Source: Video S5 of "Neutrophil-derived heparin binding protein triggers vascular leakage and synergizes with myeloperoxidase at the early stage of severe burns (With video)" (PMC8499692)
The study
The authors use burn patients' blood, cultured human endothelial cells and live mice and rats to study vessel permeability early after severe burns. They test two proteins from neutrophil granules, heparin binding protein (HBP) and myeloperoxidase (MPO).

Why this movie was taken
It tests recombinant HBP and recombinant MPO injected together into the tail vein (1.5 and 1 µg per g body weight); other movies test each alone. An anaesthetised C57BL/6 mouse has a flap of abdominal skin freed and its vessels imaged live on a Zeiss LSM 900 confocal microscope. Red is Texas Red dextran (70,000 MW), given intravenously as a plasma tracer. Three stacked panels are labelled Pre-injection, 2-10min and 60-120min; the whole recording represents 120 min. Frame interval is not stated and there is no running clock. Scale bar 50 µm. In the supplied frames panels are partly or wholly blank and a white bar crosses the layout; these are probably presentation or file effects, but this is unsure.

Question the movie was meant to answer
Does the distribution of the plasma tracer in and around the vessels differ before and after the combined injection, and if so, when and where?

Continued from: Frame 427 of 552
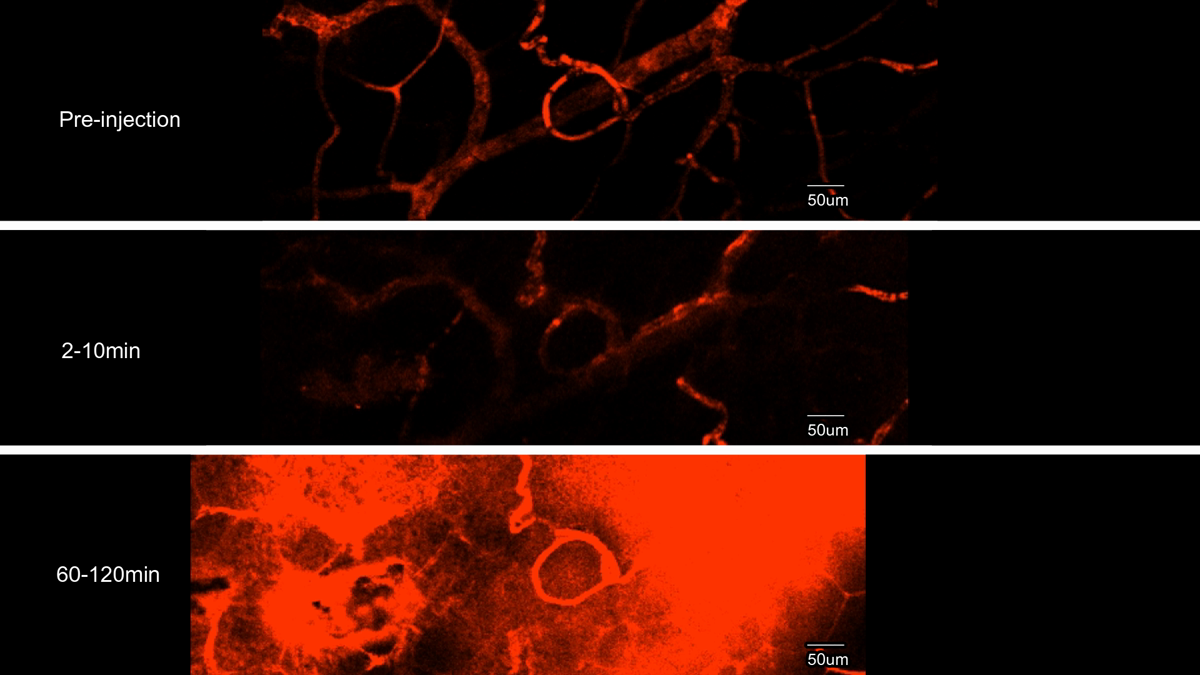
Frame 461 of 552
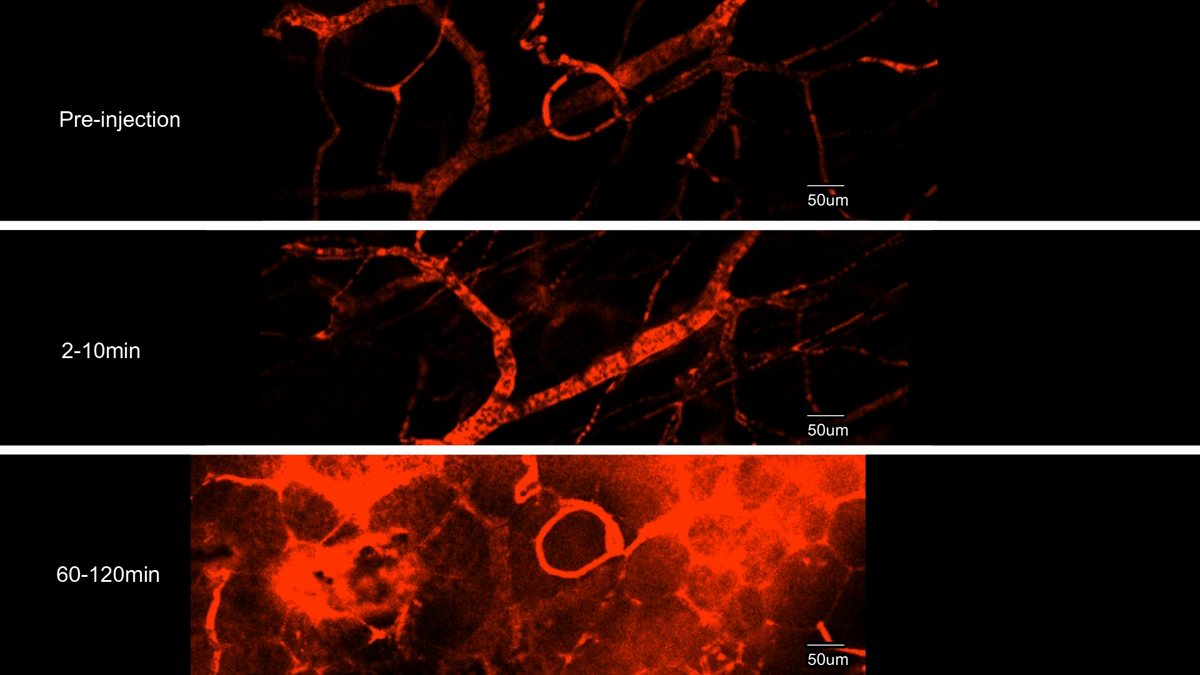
The leaked dextran has not been cleared. The late bed flips between two states, with the trunk-side pool thinning, saturating again for a while, then thinning once more as the loop shifts each time. Clearance and re-leakage could not reverse this way, so the imaging depth is probably changing, perhaps with tissue movement.

At the thinner level, rounded fat-cell-like spaces reappear inside the pool, bordered by dextran-rich matrix. This supports my earlier idea that they were masked, not filled. The tissue here is no brighter than when these spaces were last clearly visible, before the pool merged. Much of the pool's apparent growth since then was therefore probably a change of depth or brightness rather than new leakage. The loop's interior also darkens, so part of the haze I attributed to spread from outside reflected depth.

At 2–10 min, focus passes through the loop to the trunk and then fine, nearly parallel capillaries, perhaps supplying skin muscle. The trunk's sharply bounded, cell-speckled plasma and dark surroundings support an early intact barrier there. The possible early patch disappears, so it is confined in depth.

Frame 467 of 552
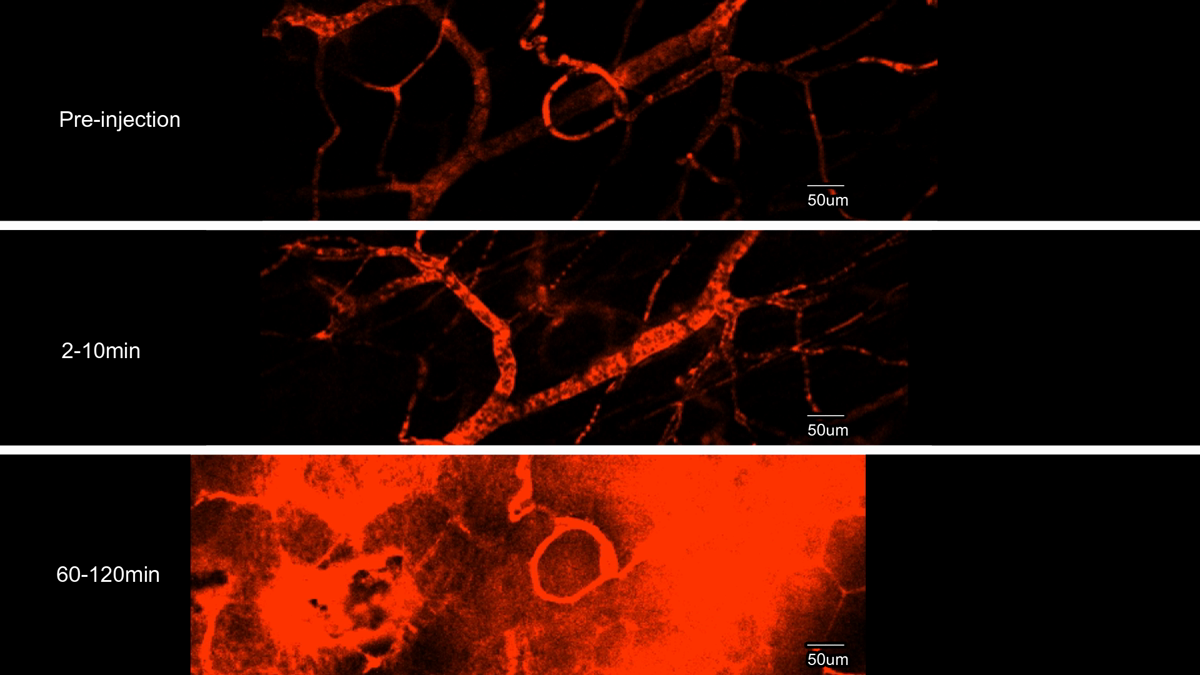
The leaked dextran pool is still present, and its sudden return says more about depth than about a new burst of leakage. In a single image step of the 60–120 min window, saturation again covers the fat-cell-like spaces by the trunk's branching end, while the loop shifts by roughly 30 µm. The vessel in the far lower corner slides to the edge of the view rather than closing. Its surrounding tissue, followed with this movement, brightens too, though it remains far darker than the pool. The deposit is probably thick, with its densest dextran at a different level from the spaces seen before, although a brightness change coinciding with the movement could add to the effect. Further leakage may continue, but these flips would hide it.

The loop's interior hazes again, more in its centre than beside its wall. That fits dextran lying above or below it better than escape across the loop's wall, which stays distinct.

At 2–10 min, a slight refocus sharpens capillaries near the trunk's branching end. Tissue around them stays dark, so the site of the later pool shows no early leak at this depth.

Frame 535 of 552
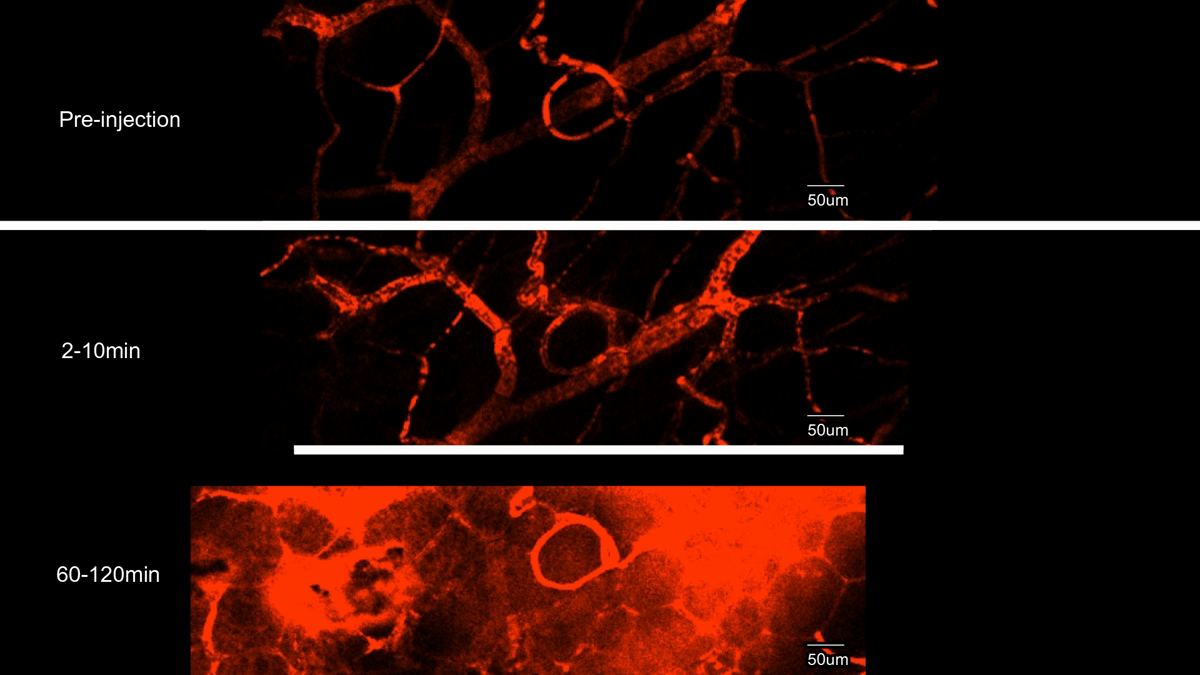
The leak persists to the end of the recording as a delayed, regional failure of the barrier. In the 60–120 min window the saturated pool flips back toward its thinner appearance, again uncovering fat-cell-like spaces framed by dextran-rich matrix. This fits another depth change better than clearance. Haze around these spaces then thickens slightly before the panel stops updating, as the pre-injection panel also does, so the steady pattern that follows is a held image and says nothing about leakage.

The 2–10 min view refocuses from the trunk toward the loop and resolves both, though the trunk's blood-cell gaps are clearer than the dim loop. With the loop resolved in all three panels, tissue around the trunk's branching end is dark before injection and at 2–10 min, but full of dextran late. Focus alone is therefore an unlikely explanation for the leak, though gain, surgery and time remain uncontrolled. Weakened junctions or glycocalyx are probable causes, but neither is seen here.

The late loop is a solid ring without its earlier blood-cell gaps. It was already smooth when first shown, before its signal saturated, so saturation alone does not explain it; slight defocus, fewer red cells or dextran held at its wall are possible. At 2–10 min, the gaps keep changing, consistent with continuing flow.

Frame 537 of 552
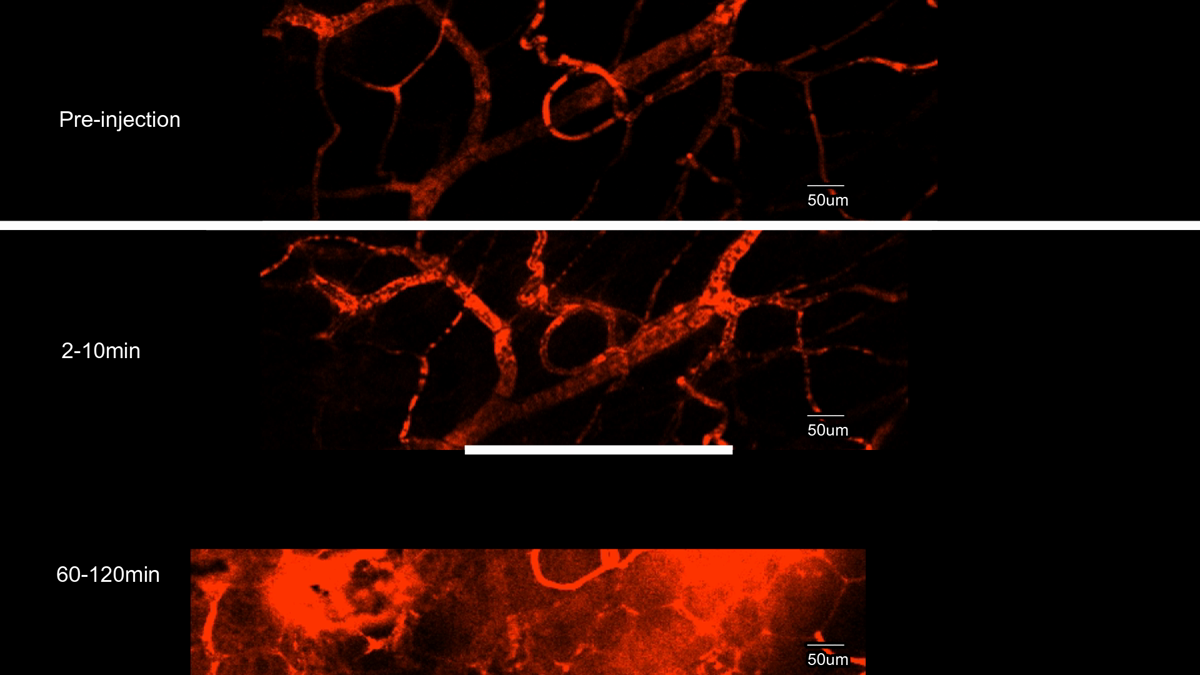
The microcirculation shows no new response here. The 60–120 min panel is being wiped away from its upper edge as part of the presentation, so the loss of the trunk-side pool from view is not clearance. Where tissue remains visible, the dense patch, the dextran-rich matrix around fat-cell-like spaces and the lower arc of the loop keep the same pattern and brightness. This panel is a held image by now, so its steadiness shows neither continued leakage nor a barrier that has recovered.

The 2–10 min bed is still updating. Blood-cell gaps in the trunk change once more while the vessel outlines and the dark tissue around them stay put, which fits blood still moving through vessels that hold their dextran.

Delayed leakage still stands, because early tissue around the branching end is dark in this view, where the trunk is sharper than the loop, and was also dark when the view focused on the loop.

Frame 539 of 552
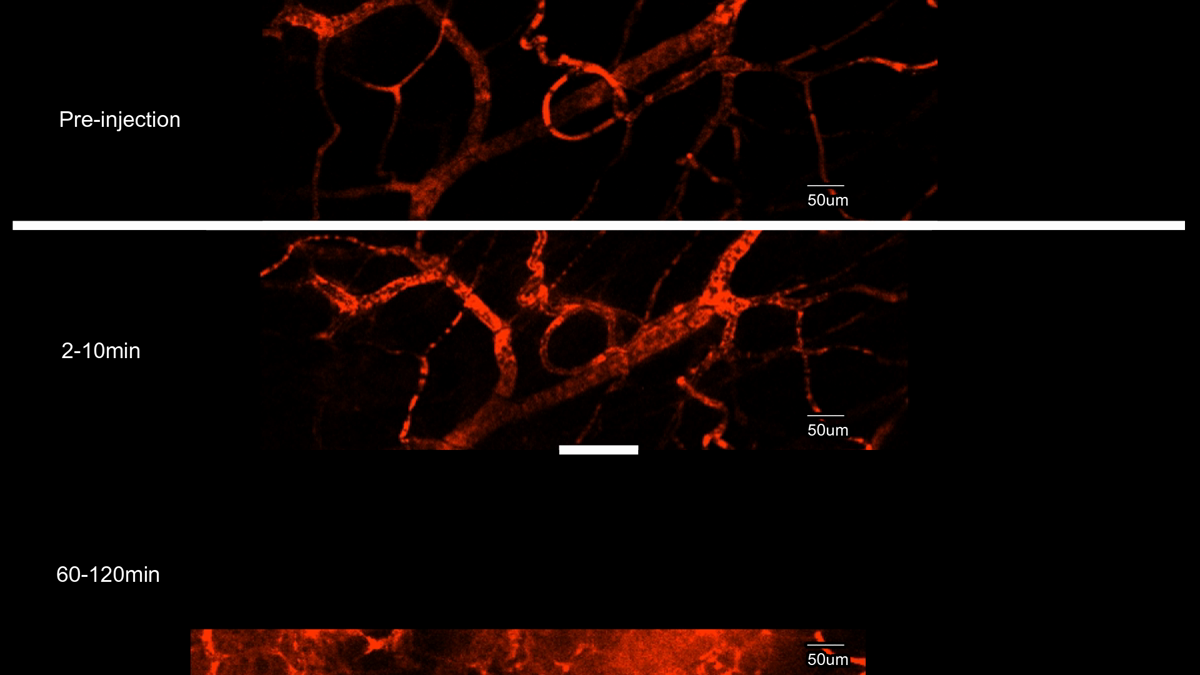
The microcirculation shows no new response; the wipe has now hidden the loop, the dense patch and most of the trunk-side pool, so their disappearance is not clearance. In the strip of late tissue still showing, dextran keeps the same pattern and brightness, as expected of a held image. It hazes the matrix well away from the trunk's branching end, yet fine vessels still stand out above it, so they probably still carry tracer-filled plasma, although dextran held at their walls would look similar. Tissue around the vessel in the far lower corner stays much darker, which again fits a regional leak, with depth as a possible contributor.

The 2–10 min vessels are unchanged down to their blood-cell gaps, but so brief an interval falls within the display of a single image, so this is not evidence that flow has stopped. The conclusion of delayed, regional leakage neither gains nor loses support here.

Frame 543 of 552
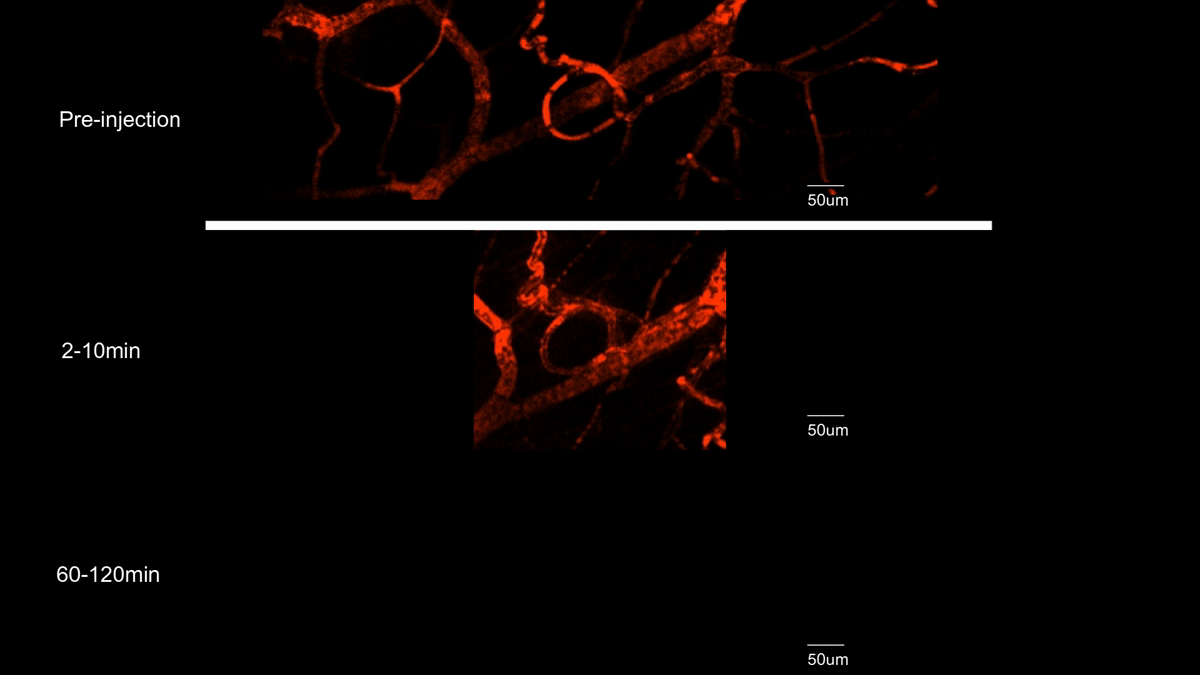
The microcirculation shows no new response. The wipe has removed the last strip of late tissue and is now closing over the 2–10 min bed from both sides, so the disappearance of vessels there is neither loss of perfusion nor clearance of dextran. The late panel was a held image before it was covered, so it cannot show whether the barrier was recovering or the leaked tracer draining away.

What remains of the early bed still shows plasma dextran held within the walls of the loop and trunk, with dark tissue between them. Blood-cell gaps in the trunk have changed once more, so blood was still moving when this early image was taken. The same two vessels in the held pre-injection image also have dark surroundings. Their relative brightness differs, with the loop stronger before injection and the trunk stronger at 2–10 min, which probably reflects depth rather than a change in permeability. Delayed, regional leakage remains the best reading.

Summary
In mouse skin, endothelial junctions and the glycocalyx normally keep most 70 kDa dextran in plasma while blood cells pass through. Before injection, dextran stays inside the loop, trunk and capillaries, and the tissue is dark. At 2–10 min after HBP plus MPO, vessels still have distinct walls and blood-cell gaps that keep changing to the end, with mostly dark tissue at several depths. One faint patch is confined to a shallow range of depths and does not brighten over these minutes, so a skin structure fits it better than a growing leak.

In the 60–120 min window, dextran already lies in the tissue when first shown. Over roughly the first 40% of the panel it builds up regionally around the trunk's branching end and in a separate patch, while the loop keeps a distinct outline. The pool then saturates and merges, but when the fat-cell-like spaces reappear near the end, tissue there is no brighter than before the merging. Much of the later expansion is therefore probably depth or brightness change, and the bed visibly swings by tens of micrometres during the reversals. The pool persists until its image is held and wiped away. HBP and MPO may have weakened junctions or glycocalyx, but neither is seen. The onset falls in the unrecorded interval between about 10 and 60 min, or near its edges.

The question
Yes, the tracer distribution differs, mainly late. Dextran is confined to vessels before injection and largely so at 2–10 min, but fills much of the tissue at 60–120 min, most densely around the trunk's branching end and in the patch. Frames 137 and 407 show this best; in 407 the loop is resolved in all three panels, yet only the late tissue is full of dextran. Frame 467 shows dark early tissue at the trunk's depth.

The movie answers where and roughly when, but only partly. Onset, leak rate and cause remain unknown, because depth varies, signal saturates, and this movie has no vehicle control for surgery, gain or time. The study's separate sham movie keeps dark tissue through 30 min, which argues against rapid leakage from surgery alone but does not cover the 60–120 min window.

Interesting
1. The loop keeps a sharp wall beside heavily leaking tissue. Arterioles may resist HBP and MPO better than venules; in mouse ear skin another permeability factor, VEGFA, makes capillaries and venules leak (PMC6048163). I am moderately sure of the contrast, but not of vessel identity. Smooth-muscle and venular markers, flow direction and unsaturated three-dimensional imaging would test this.

2. Leaked dextran outlines rounded spaces mostly 60–80 µm across, probably fat cells, and the denser pool seems to lie at another depth. Matrix between fat cells may steer or store leaked plasma protein. I am fairly sure the spaces exclude dextran, less sure what they are. A lipid dye with z-stacks, and labelled albumin, would test this.

3. The loop's blood-cell gaps, clear before injection and at 2–10 min, give way to a smooth ring late, already before its signal saturates. Slight defocus, fewer red cells entering the loop, or dextran held at or in its wall are all possible. My confidence is low. Labelled red cells, lower gain, a glycocalyx stain and a second tracer injected late would separate these.

4. In the study's single-protein movies, haze appears sooner: slightly within 7.5–15 min for HBP alone, and from roughly 10 min for MPO alone. The later onset here may reflect a different bed, depth or display rather than slower action of the pair. My confidence is low. Matched beds and fixed gain would test this.

